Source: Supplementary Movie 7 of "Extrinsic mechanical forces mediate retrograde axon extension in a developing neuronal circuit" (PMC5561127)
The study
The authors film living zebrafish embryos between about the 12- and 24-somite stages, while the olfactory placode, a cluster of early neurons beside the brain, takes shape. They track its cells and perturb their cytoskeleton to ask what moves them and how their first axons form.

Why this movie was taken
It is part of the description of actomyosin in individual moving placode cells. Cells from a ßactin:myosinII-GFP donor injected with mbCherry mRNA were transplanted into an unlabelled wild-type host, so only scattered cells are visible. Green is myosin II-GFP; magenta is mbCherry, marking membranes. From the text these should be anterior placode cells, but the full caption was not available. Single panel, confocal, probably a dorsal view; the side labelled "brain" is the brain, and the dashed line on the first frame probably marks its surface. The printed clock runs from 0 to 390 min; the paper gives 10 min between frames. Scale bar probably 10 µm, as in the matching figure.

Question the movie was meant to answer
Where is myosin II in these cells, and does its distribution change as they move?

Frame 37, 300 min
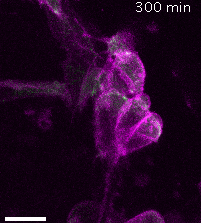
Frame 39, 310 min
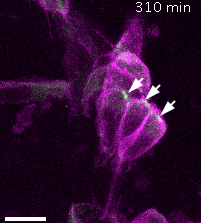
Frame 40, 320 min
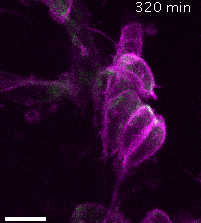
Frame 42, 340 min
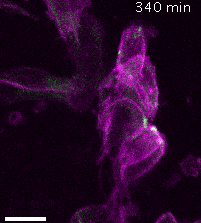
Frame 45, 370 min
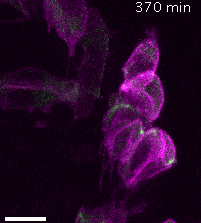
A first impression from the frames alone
Rear myosin foci cluster at a notch that becomes a cleft between two subgroups. From 290 to 370 min the brightest myosin II foci of several cells sit beside one another around the same lateral notch, instead of at each cell's own rear pole. A gap is visible there by 320 min, and by 390 min a cleft separates the outer pair from the stacked column. The foci could therefore mark a shared boundary where cells detach or sort, or cortex freshly exposed to the gap, rather than propulsion of each cell. This would explain why foci correlate only loosely with advance.

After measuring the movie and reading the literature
Motor-protein spots mostly follow cell rears, not a cleft
In one group of three migrating zebrafish nose neurons, bright myosin spots that seem to gather at a notch between cells are, in 20 of 25 sightings, nearer to the cell's own back end than to the notch, although one of the three cells is a partial exception.

What cannot be tested comes first. The movie is a maximum projection of a 44 µm stack with unlabelled host cells and no adhesion marker, so neither contact loss nor cause can be seen, and no other movie repeats the experiment. Everything below concerns three cells in one embryo.

Front-end cells of the olfactory placode migrate as teardrops, tip forward and body behind. The first reader proposed that from 290 to 370 min their myosin II spots mark a shared notch where cells separate, rather than each cell's back.

The spots are well above noise, and the notch is clear from 290 min. About 17-18 of 47 foci lie within 4 µm of it, where about a tenth of the rim lies. But one cell's rear forms part of the notch, so this alone does not decide.

Scored cell by cell, the focus is nearer the cell's own rear than the notch in 20 of 25 cell-frames: outermost 9 of 9, middle 7 of 9, innermost 4 of 7. When I shift the hand-placed landmarks at random by about 1 µm, the outermost cell stays at 8-9 of 9, while the other two remain ambiguous. The decisive evidence is therefore one cell, whose focus starts and ends about 10-12 µm from the notch.

Other measurements favour the rear reading: foci occupied that cortex 10-50 min before the notch, though this also fits myosin preceding separation; notch depth does not grow; and the leading side is brighter than the follower side in 9 of 9 frames.

Some go against it. The innermost focus sits nearer the notch at 340-360 min. At 300 min the middle cell's focus lies in a second small concavity, which I had first reported as empty. Both fit myosin gathering where a contact ends, which I put at about 17%.

At 390 min a dark line separates the outer pair from the column, but it is not an empty gap in projection.

The paper's Fig. 6b arrows these same three foci as accumulations at the front or back of moving cells. Supplementary Figure 9 shows only a modest link with speed, in 9 cells from 3 embryos, p=0.0223, so loose correlation is already in print. The notch and cleft are not mentioned in the passages searched. Myosin at separating embryonic boundaries is known elsewhere.

Ordinary rear myosin in fanned-out cells is the simplest account, about 60% likely. Propulsion is inferred by the authors and not tested here. A contact marker in single sections, in more embryos, would decide the rest.

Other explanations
1. Contact-edge or exposed-cortex response: myosin gathers where a cell's contact with its neighbour ends. For: innermost cell in 3 of 7 frames; a focus in the second concavity at 300 min (at 290 min weaker); bulges at 290-300 min; middle cell beside the notch; leading side brighter in 9 of 9 frames is compatible. Against: outermost focus 9 of 9 at its own rear, up to 11.9 µm from the notch; foci before the notch; follower side weak. Test needed: contact marker in single sections; cannot be run. About 17%.
2. Myosin-driven detachment or sorting boundary (first reader). For: foci precede the notch; a dark line appears later near it. Against: outermost cell 9 of 9; one-sided; depth flat; no known separate populations, and the paper reports coordinated neighbours with short-range intermixing. Test needed: ablation or adhesion reporter; cannot be run. About 5%.
3. Early apical poles of the later olfactory rosette, which has an actomyosin cup. For: soma-end foci side by side. Against: transient, mostly gone by 390 min; orifice opens at 28-34 hpf. No polarity marker. About 6%.
4. Overlap in projection, or an unlabelled cell in the notch, as the whole account. Cannot be excluded. About 12%.
Division rings: no division seen in these cells at these frames.

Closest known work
Nearest: PMC5561127 (opened): same movie and foci, assigned to front or rear. Left as new: only the description of the notch and the innermost focus's shift, in one cell.
PMC4172438 (opened): patches of active myosin light chain along the Xenopus ectoderm-mesoderm boundary; detachment needs myosin and is opposed by cadherin. Same idea as rival 2; differs in two tissues, Eph/ephrin cues and perturbations.
PMC5537356 (opened): contact tension, free-surface cortex and sorting; different tissue.
PMC13478634 (opened): later rosette actomyosin cup, same organ.
PMC11666240 (opened): laminin mutant placode; the passages read do not describe such a cleft.
PMC12822358 (not opened, abstract): rear supracellular actomyosin cables in neural crest.

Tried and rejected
My first draft said the second concavity (middle/outer) carries no focus; measuring it found one at 300 min, so that argument is withdrawn and rival 1 raised. My draft also said the leading side was brighter in all but one frame; it is 9 of 9. Automatic apex before frame 36 jumped to the group's front and was discarded. Enrichment near the notch is confounded by the middle cell's rear. Profiles across the cleft cannot show an open gap in projection, and those at frames 44-46 may not cross it cleanly.

